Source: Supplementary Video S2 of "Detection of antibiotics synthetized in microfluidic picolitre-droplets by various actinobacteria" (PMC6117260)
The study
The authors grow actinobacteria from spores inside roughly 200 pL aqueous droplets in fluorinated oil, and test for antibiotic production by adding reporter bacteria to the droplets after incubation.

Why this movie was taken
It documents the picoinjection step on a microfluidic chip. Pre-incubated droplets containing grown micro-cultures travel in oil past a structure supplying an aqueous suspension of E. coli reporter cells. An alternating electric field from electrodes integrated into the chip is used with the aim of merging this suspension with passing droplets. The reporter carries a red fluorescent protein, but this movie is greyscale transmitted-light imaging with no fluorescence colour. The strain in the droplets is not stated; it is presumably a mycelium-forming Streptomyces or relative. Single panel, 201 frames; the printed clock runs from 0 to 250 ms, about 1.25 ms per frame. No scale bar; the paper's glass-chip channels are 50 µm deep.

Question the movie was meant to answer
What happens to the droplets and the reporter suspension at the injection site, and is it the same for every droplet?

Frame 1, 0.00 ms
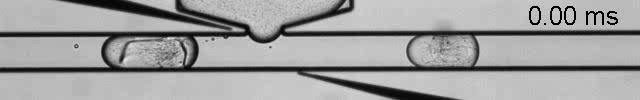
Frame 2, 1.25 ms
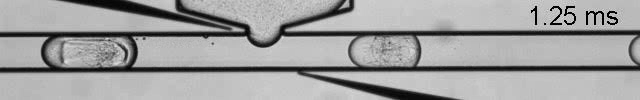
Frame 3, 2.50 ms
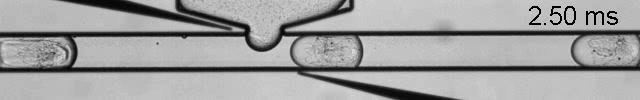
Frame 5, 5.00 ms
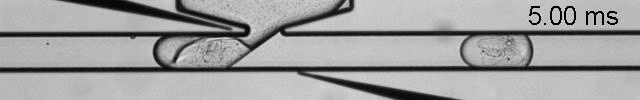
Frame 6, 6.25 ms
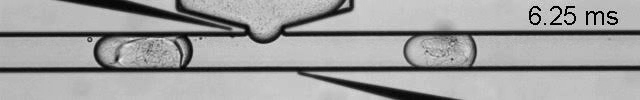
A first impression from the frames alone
Droplets with mycelium are longer than clear droplets, opposite to the shrinkage reported for metabolising yeast droplets. Seen: before any injection, clear droplets are about a tenth shorter than cultures, and some dense cultures are the longest of all (approaching at 135.00, 171.25 and 218.75 ms). Known: in yeast emulsions, consumption of solutes lowers osmolarity, so cell-bearing droplets lose water to empty neighbours. Here the order is reversed. Inference: growing mycelium may raise osmolarity by breaking polymers into small molecules or releasing solutes, drawing water from empty droplets during incubation. Droplet size would then report metabolism, and water exchange would concentrate the supposedly blank droplets. Unequal starting sizes or pooled emulsions remain plausible, since some dense cultures are barely longer than clear ones.

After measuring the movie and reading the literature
Clear droplets are smaller than bacteria-filled droplets
In one short movie, 16 clear droplets were shorter than 28 droplets holding thread-like bacteria, but the clear ones were probably made as a separate batch and starting sizes are unknown, so the gap cannot be read as a sign of metabolism.

The test that would decide this finding cannot be run: no droplet sizes at encapsulation are given for each population in what I read. What follows separates the size gap, which is seen, from its cause, which is not.

The movie shows four-day-old droplets approaching a picoinjector. I tracked 44 droplets before the nozzle. Sixteen clear ones average 65.9 pixels and 28 cultures 74.2. Of the 28 cultures, 26 exceed the longest clear droplet by more than two pixels; the other two tie with it within measurement jitter. Time, speed and edge contrast do not explain the gap. A simple plug model puts it near 15 per cent by volume.

The first reader suggested that mycelium drew water from empty neighbours. The design offers a plainer reading. The paper mixed three separately generated populations: producer, non-producer, and medium only. This movie is captioned S. hygroscopicus and S. collinus. At five spores per droplet under one per cent should be empty, yet 16 of 44 are clear, compatible with one third. So the clear droplets are probably the medium-only batch, and mycelium and batch are confounded. That batches differed in size at the start is inference. Figure 1 shows unequal droplets between separate emulsions, but with one droplet per strain.

Some measurements count against my reading. Quoted production variability is below one per cent, so batches may have been matched. Clear droplets form clusters near 62.7, 65 and 68 pixels, so sizes changed later or several runs were pooled. Water exchange could do that. Texture correlates weakly with length across all cultures (rho 0.38, p=0.04).

Others count against the osmotic reading. Within spread or tufted cultures texture does not predict length at any of five cutoffs, though groups are small, and the two shortest cultures are densely textured. The nearest paper I opened describes occupied droplets shrinking and empties swelling, while noting that metabolites might alter this. S. lividans droplets on the polymer xylan shrank markedly. The one complete droplet in Video S1 did not swell through 17 hours, but has no visibly empty neighbour.

Figures 1, 4, S2 and S3 contain no plot of size by content. I conclude that the size order is real in this one clip, that a batch difference is the likeliest cause at about 60 per cent, and that osmotic swelling remains possible. Measuring each labelled population at day zero and day four would settle it.

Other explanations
1. Osmotic water flow from clear to culture droplets over 4 days (first reader), about 25%. For: near-complete separation in the predicted direction (26 of 28 clear of overlap); co-incubation; uneven clear droplets, as neighbour-dependent exchange could give; weak pooled texture correlation (rho 0.38, p=0.04). Against: no texture relation within either form (small n; texture is a poor biomass measure); opposite published direction for bacteria; S. lividans on the polymer xylan shrank; no swelling in Video S1 (n=1). None of these excludes it. 2. Dyes or medium giving unequal starting osmolarity, about 6%: labels differ among populations, concentrations not seen. 3. Coalescence, splitting or evaporation in storage and reinjection, about 7%: explains spread among clear and tuft droplets better than sorting by content. 4. Optical or hydrodynamic lengthening at equal volume, about 2%: velocity and edge contrast argue against it; interfacial tension not measured.

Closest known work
PMC9785555 (opened by keyword), the nearest: bacteria in water-in-oil droplets; says occupied droplets lose water to empties, and that metabolites may alter shrinkage or swelling. Same: size by occupancy. Differs: direction reversed here. It cites Boitard 2012 (PMC3358915, tried, not in the open collection) and Geersens 2022 (searched, not found), both known here only by citation. PMC8166820 (opened by keyword): S. lividans droplets shrank markedly after 48 h on xylan, put down to osmotic change; same genus, opposite sign, other strain and medium. PMC4735829 (opened by keyword): osmotic imbalance moves the dispersed phase between droplets in fluorinated oil; no cells. Left as new: only an unexplained reversed size order in one clip.

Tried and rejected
A first segmentation by hole filling missed clear droplets and under-measured lengths and was replaced by edge detection that finds both kinds. Time, velocity, edge contrast and spacing were tested; spacing gave non-significant trends (tufts rho 0.50, p=0.056; clear rho 0.40, p=0.13). The pooled texture correlation did not survive within culture forms. My earlier wording that no culture overlaps the clear range was too strong: two tie.

